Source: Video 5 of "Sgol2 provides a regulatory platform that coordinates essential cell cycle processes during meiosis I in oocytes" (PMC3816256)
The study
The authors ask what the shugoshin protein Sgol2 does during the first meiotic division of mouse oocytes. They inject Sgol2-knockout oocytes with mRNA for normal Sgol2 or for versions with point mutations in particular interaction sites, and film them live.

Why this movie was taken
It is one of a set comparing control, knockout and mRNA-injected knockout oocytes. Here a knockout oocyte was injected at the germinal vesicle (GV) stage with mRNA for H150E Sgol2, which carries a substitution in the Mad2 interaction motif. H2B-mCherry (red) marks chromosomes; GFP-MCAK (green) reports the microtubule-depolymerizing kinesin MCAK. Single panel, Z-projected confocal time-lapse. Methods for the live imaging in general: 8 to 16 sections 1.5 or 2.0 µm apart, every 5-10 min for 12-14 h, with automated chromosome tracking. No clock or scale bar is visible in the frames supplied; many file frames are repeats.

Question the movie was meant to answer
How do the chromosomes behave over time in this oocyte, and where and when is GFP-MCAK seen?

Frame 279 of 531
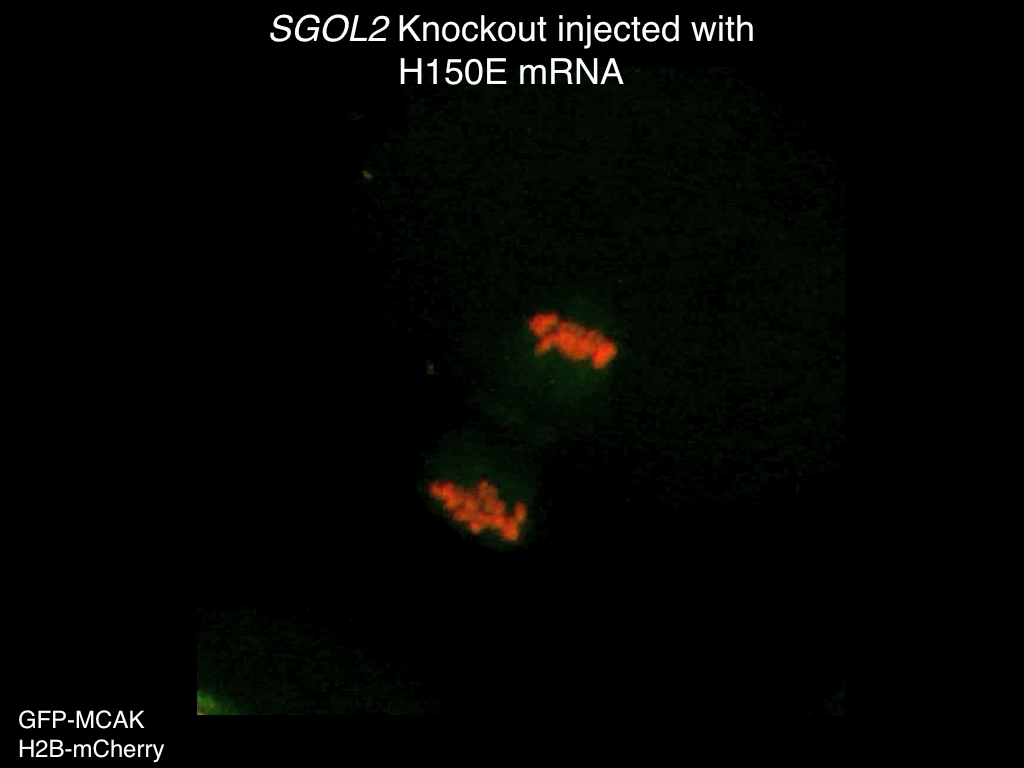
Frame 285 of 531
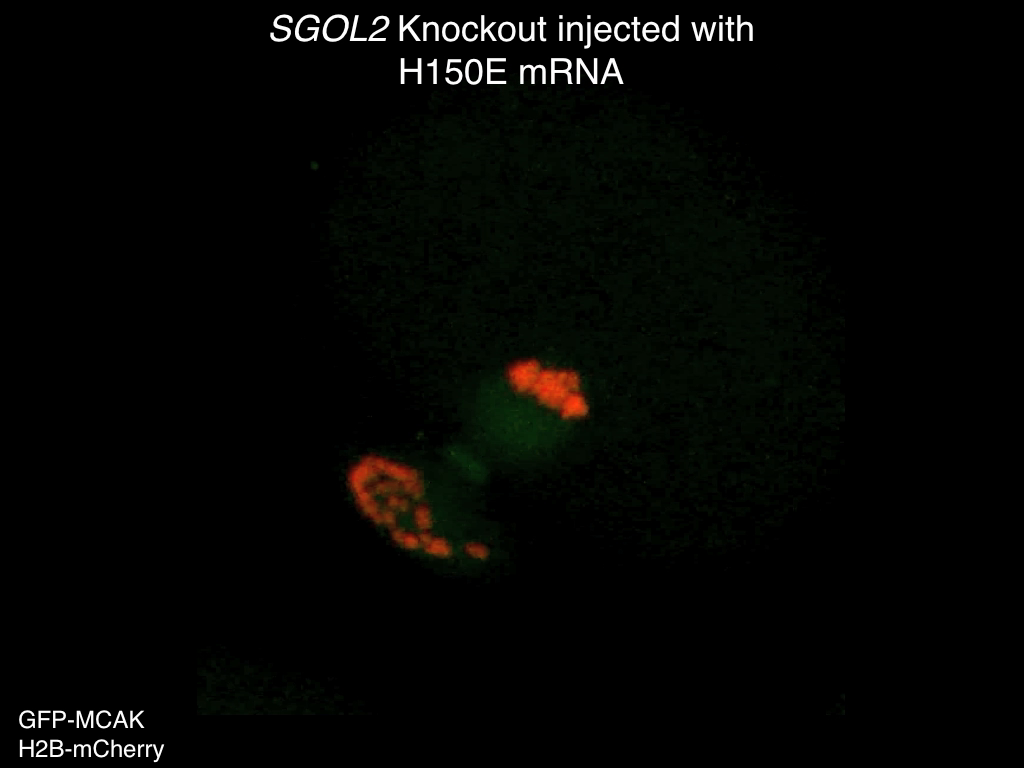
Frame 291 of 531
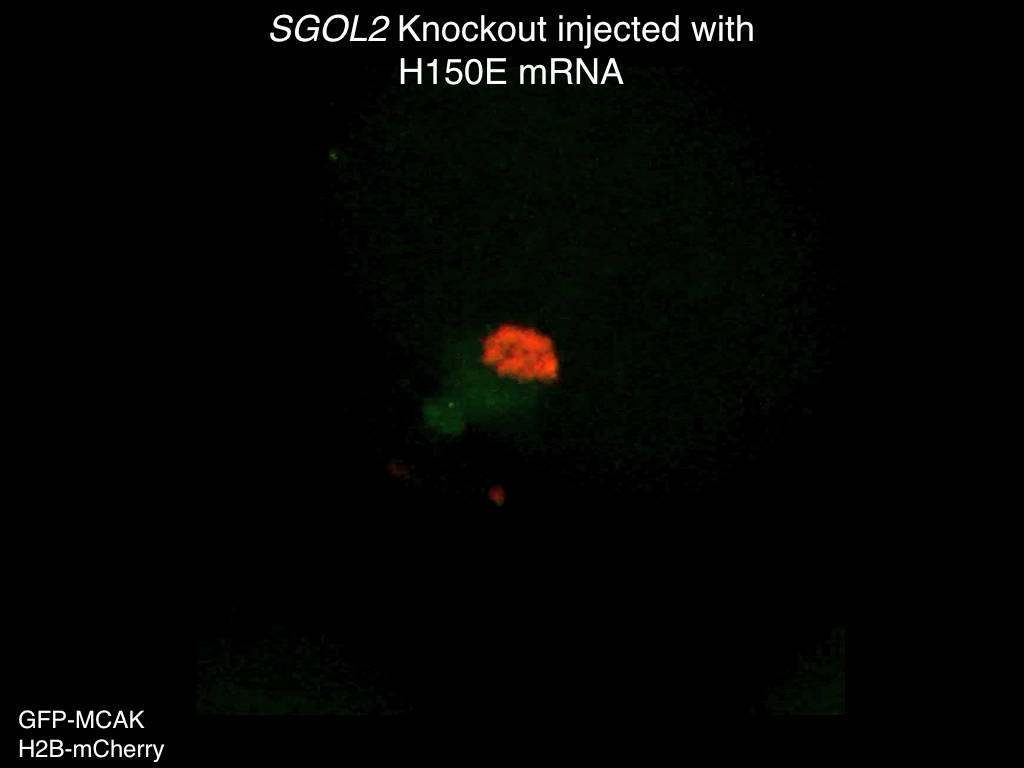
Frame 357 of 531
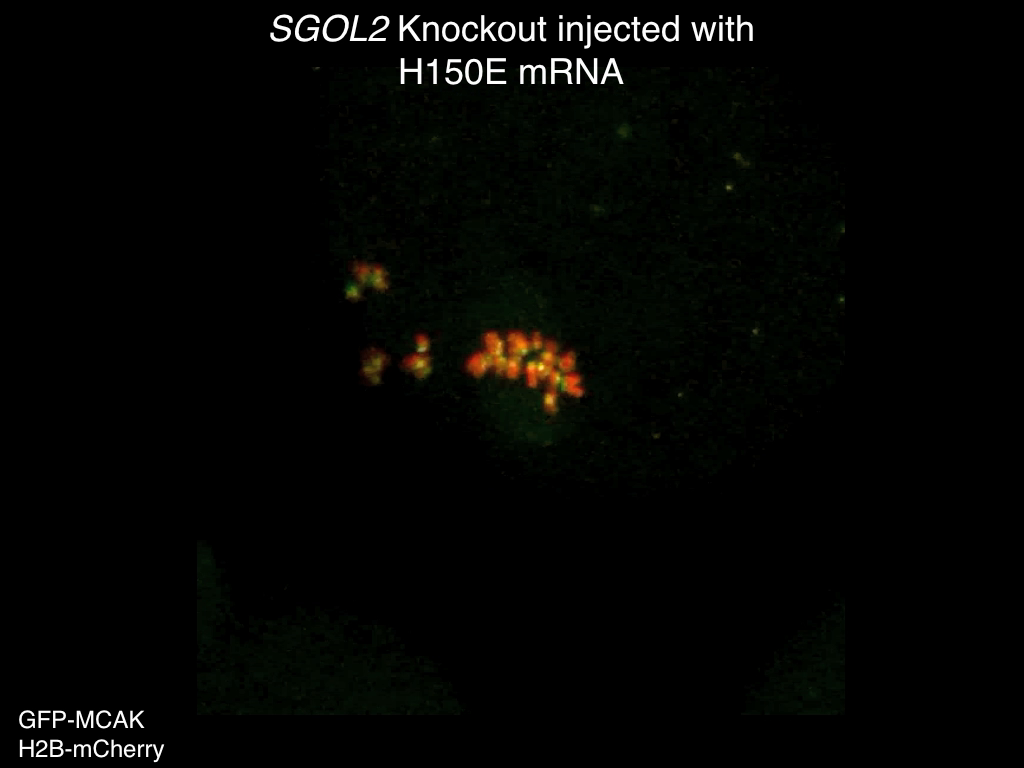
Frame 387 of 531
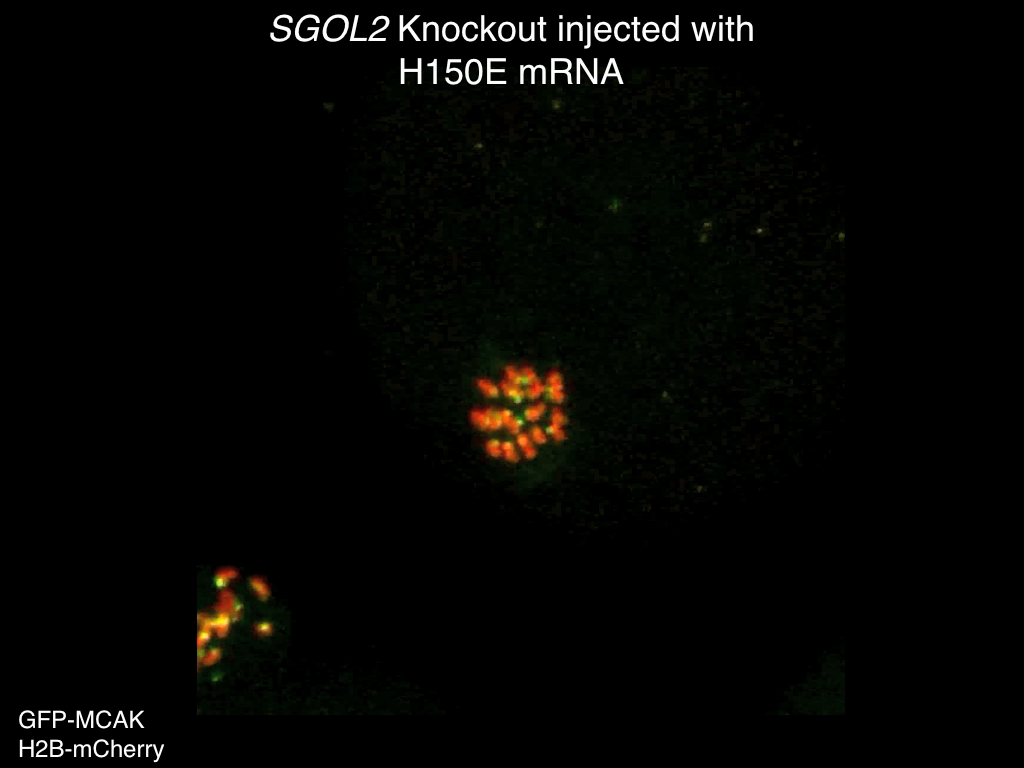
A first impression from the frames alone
Smooth chromatin appears on the MCAK-rich midbody-like patch and later lies against the oocyte's meiosis II set. Seen: at 297 the patch carries GFP-MCAK with little H2B. At 311 a diffuse H2B body overlies it, with other chromosomes nearby. At 326 a chain of bodies runs from the oocyte's set to a smooth lump and a small MCAK-bearing body. At 341 a lump with few MCAK foci sits against the end of the gathering row, and by 371 it is no longer distinguishable. Inference: polar body chromosomes may simply overlap in projection. Otherwise, chromatin delayed at the division site, or polar body dyads captured by the second spindle through a still-open bridge, may have re-entered the oocyte. Re-entry would make an aneuploid egg although anaphase showed no obvious laggard, an error a plate-based score would miss. Confidence in re-entry is low.

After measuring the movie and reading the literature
Polar body chromosomes dock at the division bridge
In three of the four filmed eggs followed long enough, discarded chromosomes touched the polar-body side of the closing division bridge; in one of them they then overlapped the egg's own chromosomes in the flattened movie, and whether they went back into the egg cannot be told.

At the end of meiosis I a mouse oocyte expels half its chromosomes in a polar body, joined for a time by a midbody, where GFP-MCAK also gathers. The first reader saw chromatin appear on that patch and later lie against the egg's new set, and asked whether polar body chromosomes had returned. The tests that would settle this - depth, membrane, an exact centromere count - cannot be run on this projected movie.

The observation holds, in one oocyte. At 279-297 no H2B body lies between the separating sets. At 303 a body of about 780 px appears on the patch and is followed to 339; its brightness suggests two to four chromosomes. It bears MCAK foci, so it is not featureless. It touches the oocyte set at 333-339 and is lost in the row by about 351.

Its late appearance argues against a laggard. In 4 of 5 images the green patch lies between the lump and the oocyte set, placing the lump on the polar body side; at 315 a smaller body touches the patch from the oocyte side too. Rough outline fits have the lump start at the oocyte's edge and move inside it. That alone does not mean entry: another body, which emerged from an outlying group at the edge, also lies inside the outline at 357-375 and fades without joining.

Four movies run past telophase. Non-oocyte chromatin comes within 0-3 px of the patch in three: Video 5, Video 3 (normal Sgol2) and Video 6 (T521A T600A). In Video 4 (N54A) it stays apart, nearing to 4-7 px only at the end. So docking is not specific to H150E. In Video 3, the one case that can be followed clearly, the clump stays in a visible polar body and opens into separate chromosomes by 232-256.

Whether the Video 5 lump joined the egg is open. It is never seen to leave. Counting cannot help: adding three artificial chromosomes barely changed the count. Summed H2B does rise after contact, as re-entry predicts, but so do plate tilt and label.

The source figures opened (3, 4, 5, 6, 8) show no docking; the H150E film strip stops in metaphase I. The nearest paper read describes a polar-body-facing cap on the mouse midbody, not chromosomes touching it. I read the overlap as docked polar body chromosomes in projection, 75-80%; re-entry about 15%. What causes docking is untested.

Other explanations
(a) PB dyads re-enter and join the egg's set: about 15%. For: the lump moves toward the set, the patch fades as they meet, no separation is seen. Against: Video 3 and the internal control. Chromosome number is neutral: watershed gives 12-19 in Video 5 (375-417) and 17-22 in Video 3 at its finest setting, and about 19-21 by eye at 381, but pasting 3 extra bodies into four Video 5 images raised the count by only -0.2 to +1.1 on average, with any rise in 20-63% of trials. Summed H2B of the set rises from about 670-700k (315-327) to 877-1007k (375-411), in the direction re-entry predicts, but the plate turned face-on and signal kept rising to 1160k at the end, so it does not discriminate.
(b) Chromatin that lagged at the division site: about 3%; none is visible there at 279-297.
(c) Oocyte chromosomes that strayed to the patch and were regathered: about 4%; small bodies in the 315-321 chain probably are oocyte chromosomes and one touches the patch at 315, but the lump lies beyond the patch.
(d) Splice, noise or bleed-through: rejected; the body is followed at 7 time points in red.

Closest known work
Nearest: PMC10602078 (opened in passages): the mouse oocyte midbody carries a cap that bulges toward the polar body and limits protein leak before abscission. Same: an asymmetric midbody with a PB-facing side at this stage. Differs: the passages read do not describe PB chromosomes touching it or returning. PMC7760350 (opened in passages): ascidian first midbody remnant persists at the egg surface and the first polar body becomes tethered via the second. Differs: species, stage, no chromosome contact. PMC6680117 (abstract only): chromosome dynamics in meiosis II mouse eggs, not polar body chromatin. Left as new: only the contact of PB chromosomes with the midbody patch in 3 oocytes; cause and consequence untested.

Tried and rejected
Chromosome counting: MCAK foci over-count (23-28 in Video 5; 20-27 in Video 3 with a partly clipping crop); watershed under-counts and fails a spike-in of 3 bodies (mean count from 16, 18, 17, 14 to 17.1, 17.8, 16.8, 14.4). The count is therefore not used as evidence. Summed H2B before and after contact: confounded by tilt and rising label. Sharpness as a depth proxy: no trend. Five title/abstract searches found no report of PB chromosome docking or re-entry; this is limited evidence of absence.

